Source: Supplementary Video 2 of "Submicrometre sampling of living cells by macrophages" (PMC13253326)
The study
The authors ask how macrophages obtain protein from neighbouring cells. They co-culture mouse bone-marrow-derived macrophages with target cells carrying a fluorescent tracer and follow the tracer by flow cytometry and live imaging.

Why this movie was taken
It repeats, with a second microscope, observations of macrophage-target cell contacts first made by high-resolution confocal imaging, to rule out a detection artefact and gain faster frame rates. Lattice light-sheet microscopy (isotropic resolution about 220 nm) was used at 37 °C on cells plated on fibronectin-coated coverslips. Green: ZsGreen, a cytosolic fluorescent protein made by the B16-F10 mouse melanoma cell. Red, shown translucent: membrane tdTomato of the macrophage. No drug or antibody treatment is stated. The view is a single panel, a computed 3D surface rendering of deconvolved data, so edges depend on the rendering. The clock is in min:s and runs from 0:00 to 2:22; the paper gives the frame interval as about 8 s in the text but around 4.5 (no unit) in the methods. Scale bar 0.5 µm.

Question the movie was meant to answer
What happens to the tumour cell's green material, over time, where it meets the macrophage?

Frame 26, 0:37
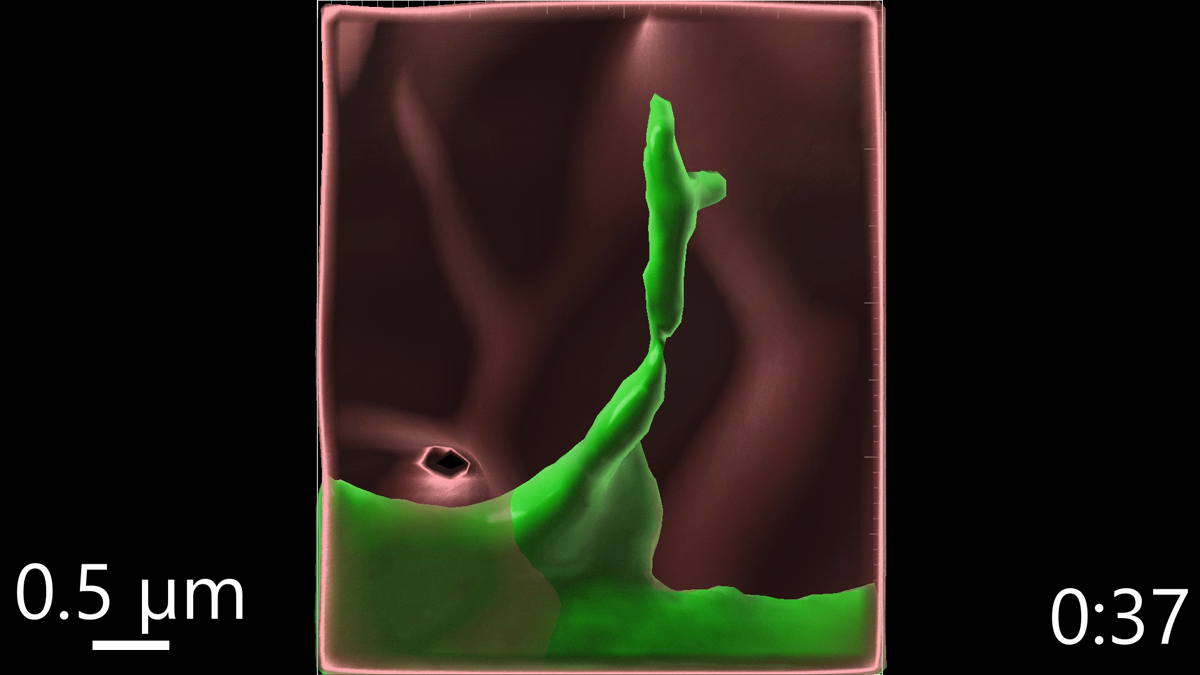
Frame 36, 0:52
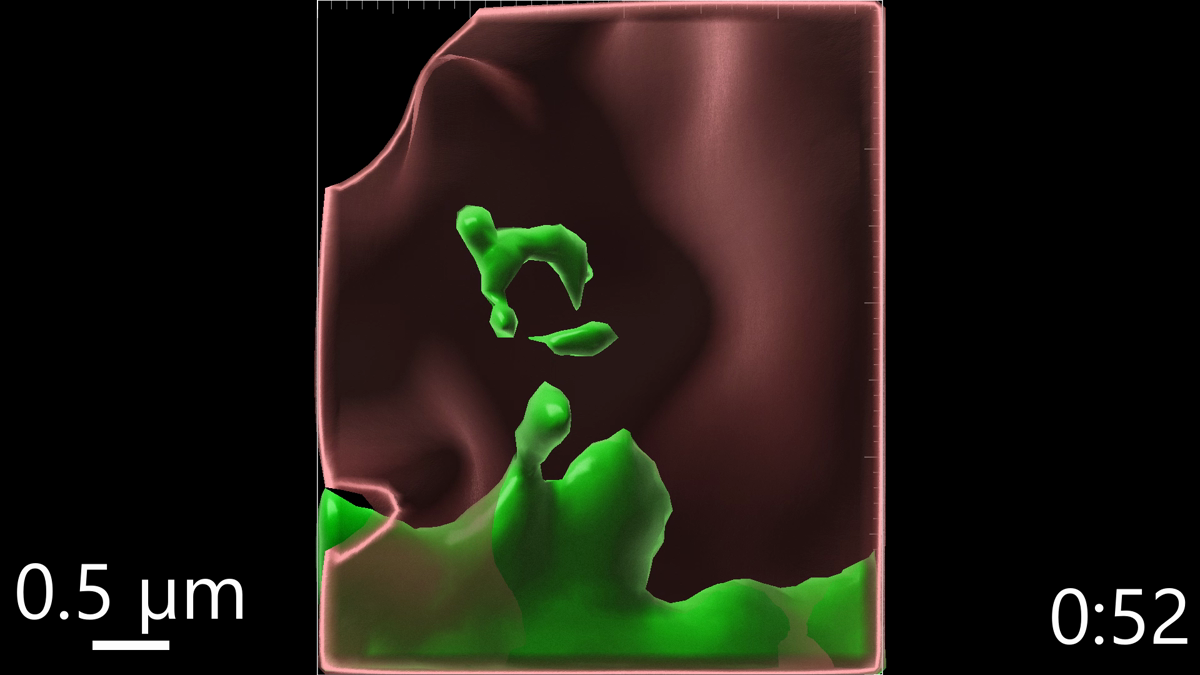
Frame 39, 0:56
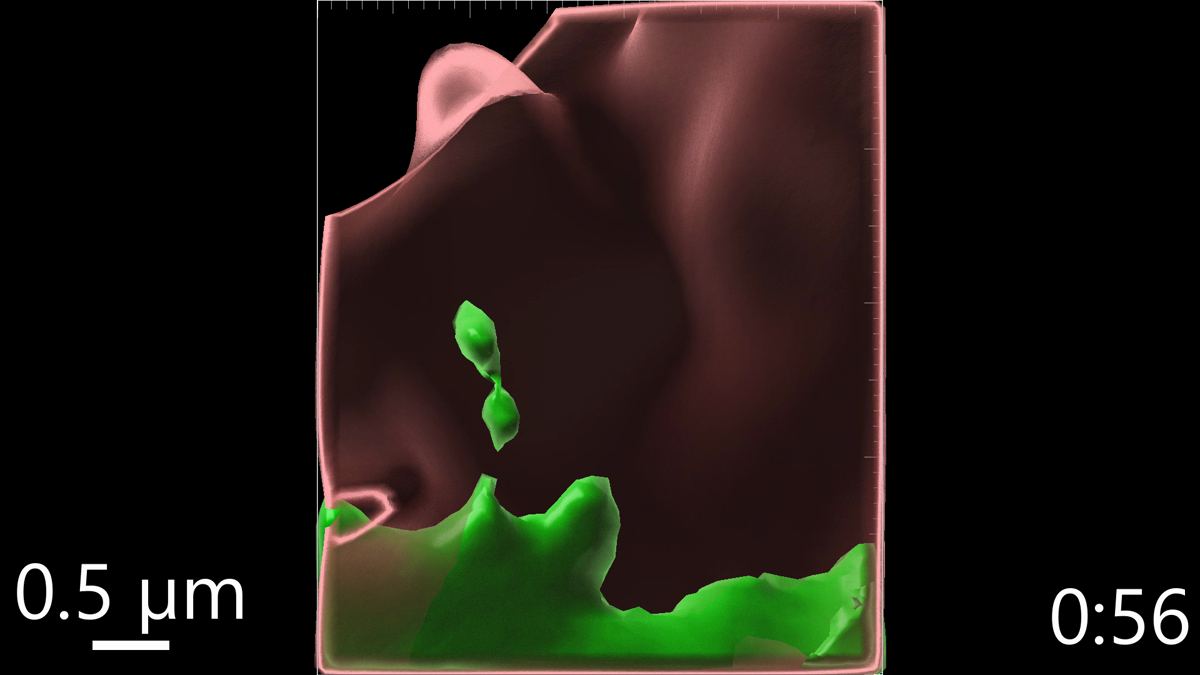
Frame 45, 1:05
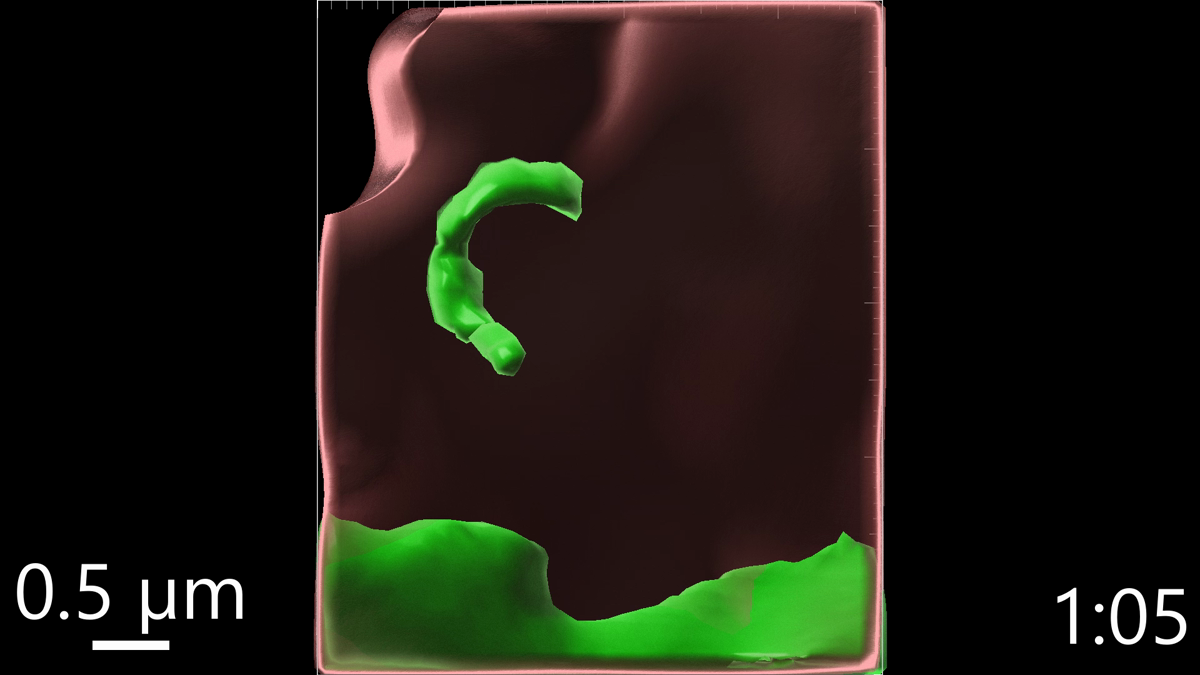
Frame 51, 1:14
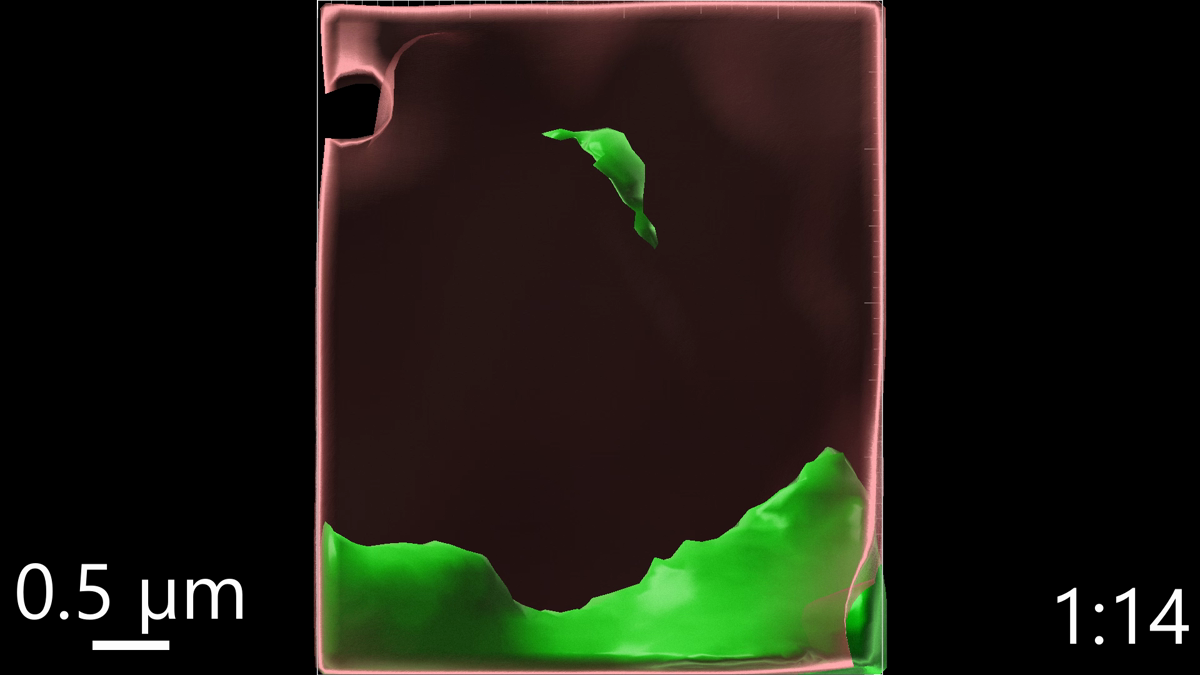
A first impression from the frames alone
The same stump appears to shed twice within about 15 s. After the finger broke by 0:42, the blunt stump became a stalked bud by 0:52, lying directly below the sliver and loop. By 0:56 the bud was replaced by a short spike, with two beads nearly in line above it. The rod from the first break lay about 1 µm to the side at 0:47, and visible ZsGreen roughly doubled by 0:52, so the loop may be largely a second outflow from the stump and not the rod curled up. Inference: scission could leave a site primed for more shedding, for example by persistent local pull, weakened cortex or retained membrane machinery, so one contact would deliver several pieces. The movie cannot identify bodies between recorded steps.

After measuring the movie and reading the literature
A broken cell finger may shed twice
In one movie, after a finger of tumour cell broke off inside a macrophage, the stump formed a stalked bud that 4.5 seconds later was gone, with two green beads just above a short spike, so a second piece may have come off, but the images cannot tell this from the bud sinking back.

What is missing comes first: this is one stump in one movie, the bud and the beads are each seen in one volume, and the tests that would decide (raw intensities, body identity between volumes) cannot be run on a surface rendering.

A macrophage draws a finger of ZsGreen cytosol from a melanoma cell; the finger snaps and leaves a stump. The first reader saw the stump bud again and thought it shed a second time.

The shapes are there. The movie holds 32 distinct volumes about 4.6 s apart. The first break is well supported: the rod lies 0.80 then 0.92 um from the body in successive volumes. A knob marks the stump at 0:42 and 0:46. At 0:52 it is a stalked bud 0.34 um wide, and at 0:56 a spike with two beads above it. With the bud itself left out of the alignment, the lower bead falls 0.2-0.4 um above the expected bud site, though the alignment is loose. Bud and bead pair have similar volumes, 0.025 and 0.023 um3. A second release is plausible.

It is not shown. The bead-to-spike gap, 0.17 um, is below the 220 nm resolution. In Supplementary Video 1, gaps of 0.18 and 0.37 um close again, and a piece that looked severed at 4:30 is absent at 5:00 beside a thick stump. Three protrusions vanish within one step in the main movie, and two of them leave no piece nearby. Retraction of the bud is a strong rival.

The argument from doubled green fails. Area rose 1.89-fold but estimated volume only 1.5-fold, and an equal 1.96-fold rise followed at 1:05 with no bud. The finger before breaking already held more than the loop. Pieces also vanish and return, so rendered area does not measure amount. The rod's 1.12 um jump leaves the loop's origin open.

The primed stump is a mechanism nobody tested here. Continued pull on a soft protrusion is simpler, but is also inference.

The source paper prints the 0:50 volume in Fig. 3d as 'Separation' without comment, describes one vesicle separating, and says for Video 1 that the leftover tether goes into the vesicle or back to the donor. The nearest other paper reports multiple macrophage bites along one contact with opsonised HL60 cells. What is left as new is repeat scission of one stump within seconds, at about 40%; priming about 5%. Deconvolved volumes from 0:46 to 1:01, at several thresholds, would help most.

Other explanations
(1) The bud retracts and the beads are the remodelled loop. For: the paper says, for Video 1, that the remaining tether is lost into the vesicle or back into the donor; other protrusions here collapse as fast; the body front is falling. Against: bead and spike near the registered bud site. About 35%.
(2) At 0:52 loop, sliver and bud are one strand, joined by parts too thin to render: one prolonged break. For: 0.19 um gap and reversing gaps in Video 1. Against: the rod lay 0.80-0.92 um clear in the two volumes before. About 20%.
(3) Rendering artefact throughout. Against: the knob is in two volumes before the bud and all shapes exceed resolution. About 5%.
Separate: the loop as second outflow is not supported. The distal finger before breaking held 0.434 um2 and 0.074 um3 at frame 26 (0.088-0.139 um3 at frames 20-23, same cut row), already more than the loop. It is not excluded either, since the rod's 1.12 um jump leaves identity open.

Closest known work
PMC13253326 (opened, source): same event and one of the same volumes; no discussion of a second release.
PMC12716991 (opened in passages), the nearest: macrophages take multiple bites from an HL60 cell along one interface, and low-tension surfaces are said to deform and pinch more easily. Same: several pieces from one contact. Differs: opsonised targets, surface label, not one stump. What would be left as new is repeat scission of one cytosol-filled stump within seconds, and that is unproven here.
PMC3022012 (opened in passages): rituximab-coated B cells, sub-micron puncta; no stump sequence.
PMC5964317 (opened in passages): microglia take 0.01-0.05 um3 pieces of axon and bouton; similar size, no repeat at one site.
PMC5524646 (opened in passages): amoeba trogocytosis through thin tunnels.
PMC13079925 (opened in passages): fly border cells nibble nurse cells.

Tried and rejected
Area doubling as evidence of new outflow: rejected, an equal rise occurs at 1:05 with no bud. Bud-to-bead volume match: kept as weak only, since rendered detached volume swings from 0.023 to 0.110 um3 in two steps. First registration included part of the bud and was circular; redone with the bud blanked, it agrees but is loose. Threshold sweeps cannot undo the paper's own surface threshold; at the strictest setting shaded parts of the body drop out and gaps are meaningless. Green blob at 0:15 as an earlier shedding: one volume only, not used. Video 1 as a repeat count: 30 s steps and reversing gaps prevent it.

